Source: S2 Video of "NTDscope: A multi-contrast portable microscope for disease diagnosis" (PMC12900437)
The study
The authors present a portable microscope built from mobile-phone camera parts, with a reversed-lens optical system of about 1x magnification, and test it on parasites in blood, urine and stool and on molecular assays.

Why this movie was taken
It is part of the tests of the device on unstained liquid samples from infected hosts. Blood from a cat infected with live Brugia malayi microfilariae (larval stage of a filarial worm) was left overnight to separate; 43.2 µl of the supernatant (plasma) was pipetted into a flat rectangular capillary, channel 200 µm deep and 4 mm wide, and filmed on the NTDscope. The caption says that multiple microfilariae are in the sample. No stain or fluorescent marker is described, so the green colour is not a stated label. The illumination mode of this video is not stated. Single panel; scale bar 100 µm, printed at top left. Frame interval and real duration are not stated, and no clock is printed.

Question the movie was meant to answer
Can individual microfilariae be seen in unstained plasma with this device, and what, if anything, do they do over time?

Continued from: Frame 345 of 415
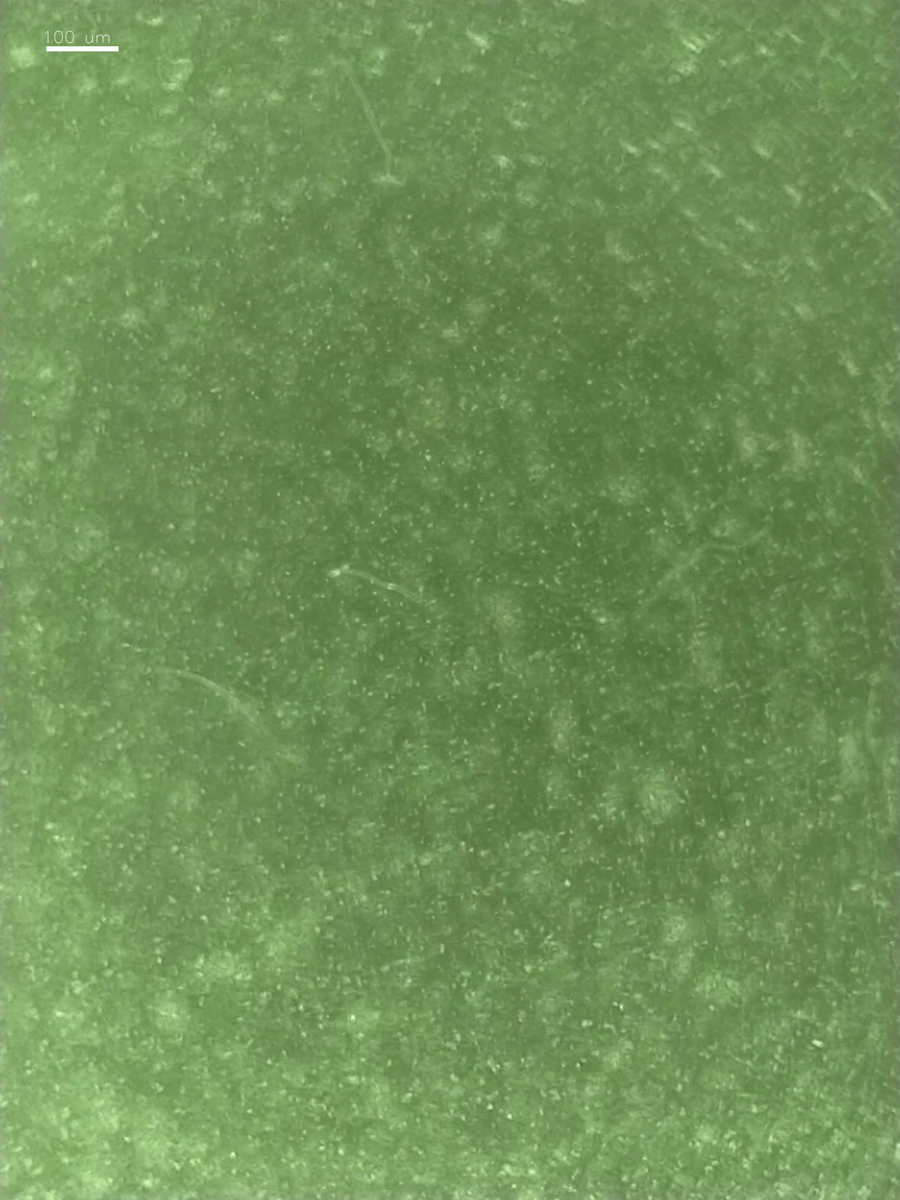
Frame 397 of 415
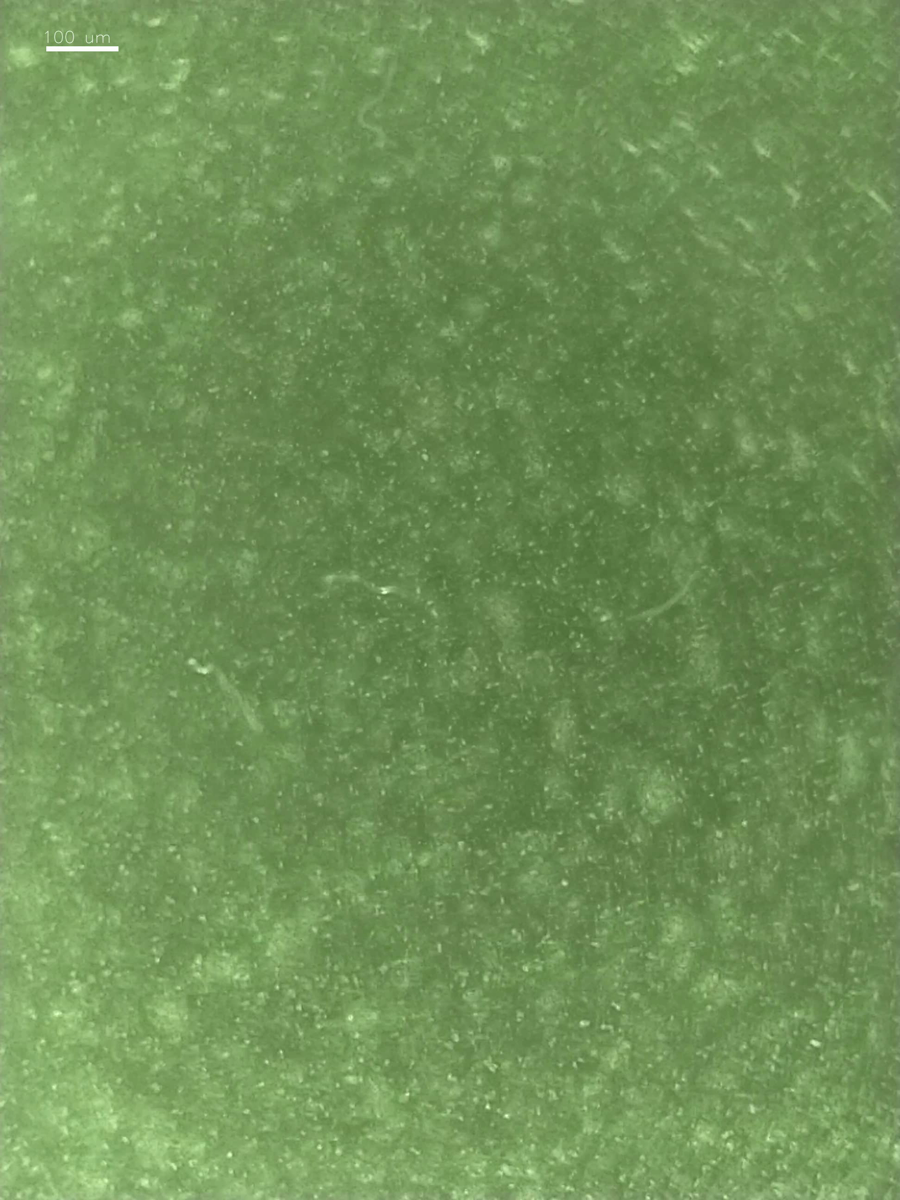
The first larva ends its rest and completes another fold-and-release cycle. Its arc dissolves into a faint smear by frame 354, when most of the body has probably left focus, and returns as a hooked arch at frame 371. By frame 380 it has straightened into a slanting line, which it nearly holds at frame 388, with about 250 µm traceable. It ends with a bright kink at one end and a straight stretch behind, so this bend is confined to one part of the body, as expected if body-wall muscle contracts locally.

The central larva moves its brightest, doubled stretch from one end to the middle as it bends into a shallow S, so tilt passes along a body that stays put. The larva beyond it bends into a J, straightens between two bright ends, then curves. The distant one kinks, beads brightly at frame 367, fades and returns as an S. At the field's edge, the sixth larva flashes and changes shape around frames 353, 359, 380 and 391, so it too is alive.

Such continued activity after a night in drawn blood suggests the worms still have usable fuel, probably glucose.

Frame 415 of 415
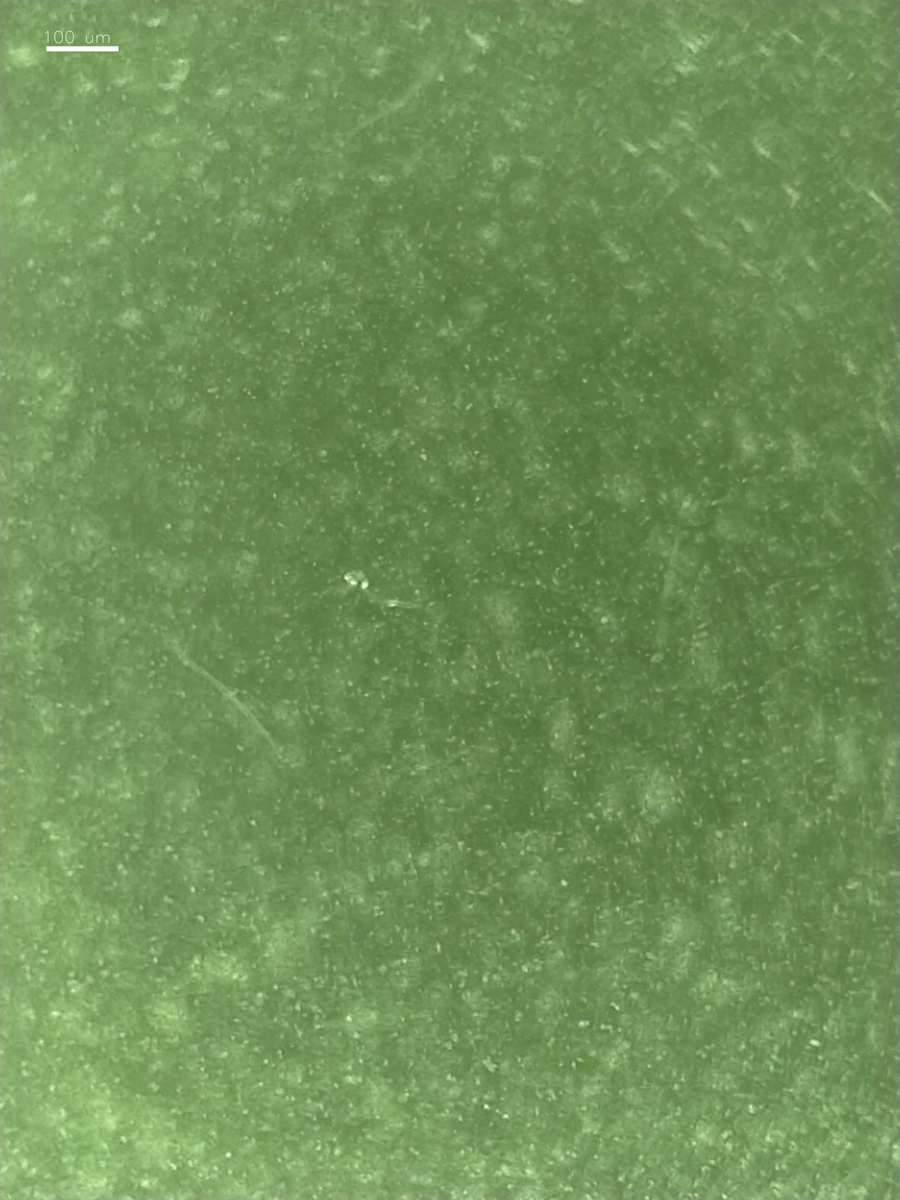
The larvae are still lashing when the film ends, again on separate schedules. The first larva folds tightly by frame 400, then releases in stages: bright points spread apart along its body by frame 406, merge into a smoother rod by frame 412, and give way to a faint, nearly straight line of about 240 µm. Muscles probably relax bend by bend, rather than all at once.

The central larva does the opposite. It flattens its S and shows doubled edges along one half, then bunches the other end into a cluster of bright points by the last frame. The doubled half stays extended, so contraction is again probably local. The larva beyond it swings from a curve to a steep, faint line, while the distant one loses its S and returns as a slanting rod.

The specks creep together far too slowly to bend the worms. Shape and self-driven bending therefore distinguish six living larvae without stain, four well within the field and two at its margins, although lashing brings no clear travel.

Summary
*Brugia* microfilariae bend when body-wall muscles contract locally against a pressurised body and springy cuticle; relaxation, elastic recoil and opposing muscles reopen the bends. No real-time interval is given, so timing is by frame. The first larva changes from rod to S and back by frame 6; the central and distant ones flex by frame 17, and the one beyond the central larva by frame 22. A fifth keeps reshaping at one corner of the field from the start, and a sixth shows at the opposite edge from about frame 161. Each of the four within the field repeatedly folds into bright points or loops, then extends. The first larva compacts at frames 166-177 and reopens to about 210 µm by frame 181, so its apparent shortening was folding and tilting in depth. Bouts alternate with quieter spells, such as frames 319-345 in the first larva and 276-310 in the central one, while neighbours keep moving. All four are still changing posture near the end. The places where they bend shift by less than half a body length over the film.

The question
The movie answers clearly that individual microfilariae can be seen unstained, and that they lash, fold and unfold without obvious sustained travel. Frame 1 alone is ambiguous, but the S-bend formed by frame 5 and released at frame 6 marks the first larva as alive. Frames 159 and 241 show four separate slender bodies, and frames 166-181 show a full fold and release. Change over time picks out six separate active sites, where a single frame shows fewer, so motion finds larvae that shape misses. Differently timed movements argue against vibration or flow as the cause. The count is still a minimum, because worms fade out of focus and two lie partly outside the view. The movie cannot give stroke rates without a clock, nor identify species from shape alone.

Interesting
1. Larvae pause and lash on separate schedules. This could reflect internally generated bouts, or partial energy depletion after a night in drawn blood. I am fairly confident of the pauses, but not their cause. In other work, *B. malayi* movement is often described as irregular and chaotic (PMC11161659). Timed filming of fresh and stored samples, with and without added glucose, would test this.

2. Vigorous bending brings little travel. The specks creep together in one direction, about 30 µm over the whole film and at nearly the same speed across the field, so the plasma flows slowly or the whole sample slips past the lens. Two larvae's sites shift the same way by about 90 µm and the first hardly at all, but focus changes which part of a worm is seen, so some slow swimming is possible and unproven. Worms may lack traction in plasma, or be hindered by glass or a weak fibrin gel. Depth-resolved tracking, tracer beads, and comparison of plasma with serum or different channel depths would help.

3. The central larva often shows paired lines about 5-6 µm apart, as at frames 117-121 and 137, close to a microfilaria's known width. They may be body or sheath edges, or an optical effect. Confidence is moderate. Lectin staining of the sheath, used elsewhere to score sheathed larvae (PMC2577134), and higher-resolution imaging of the same worm could decide.

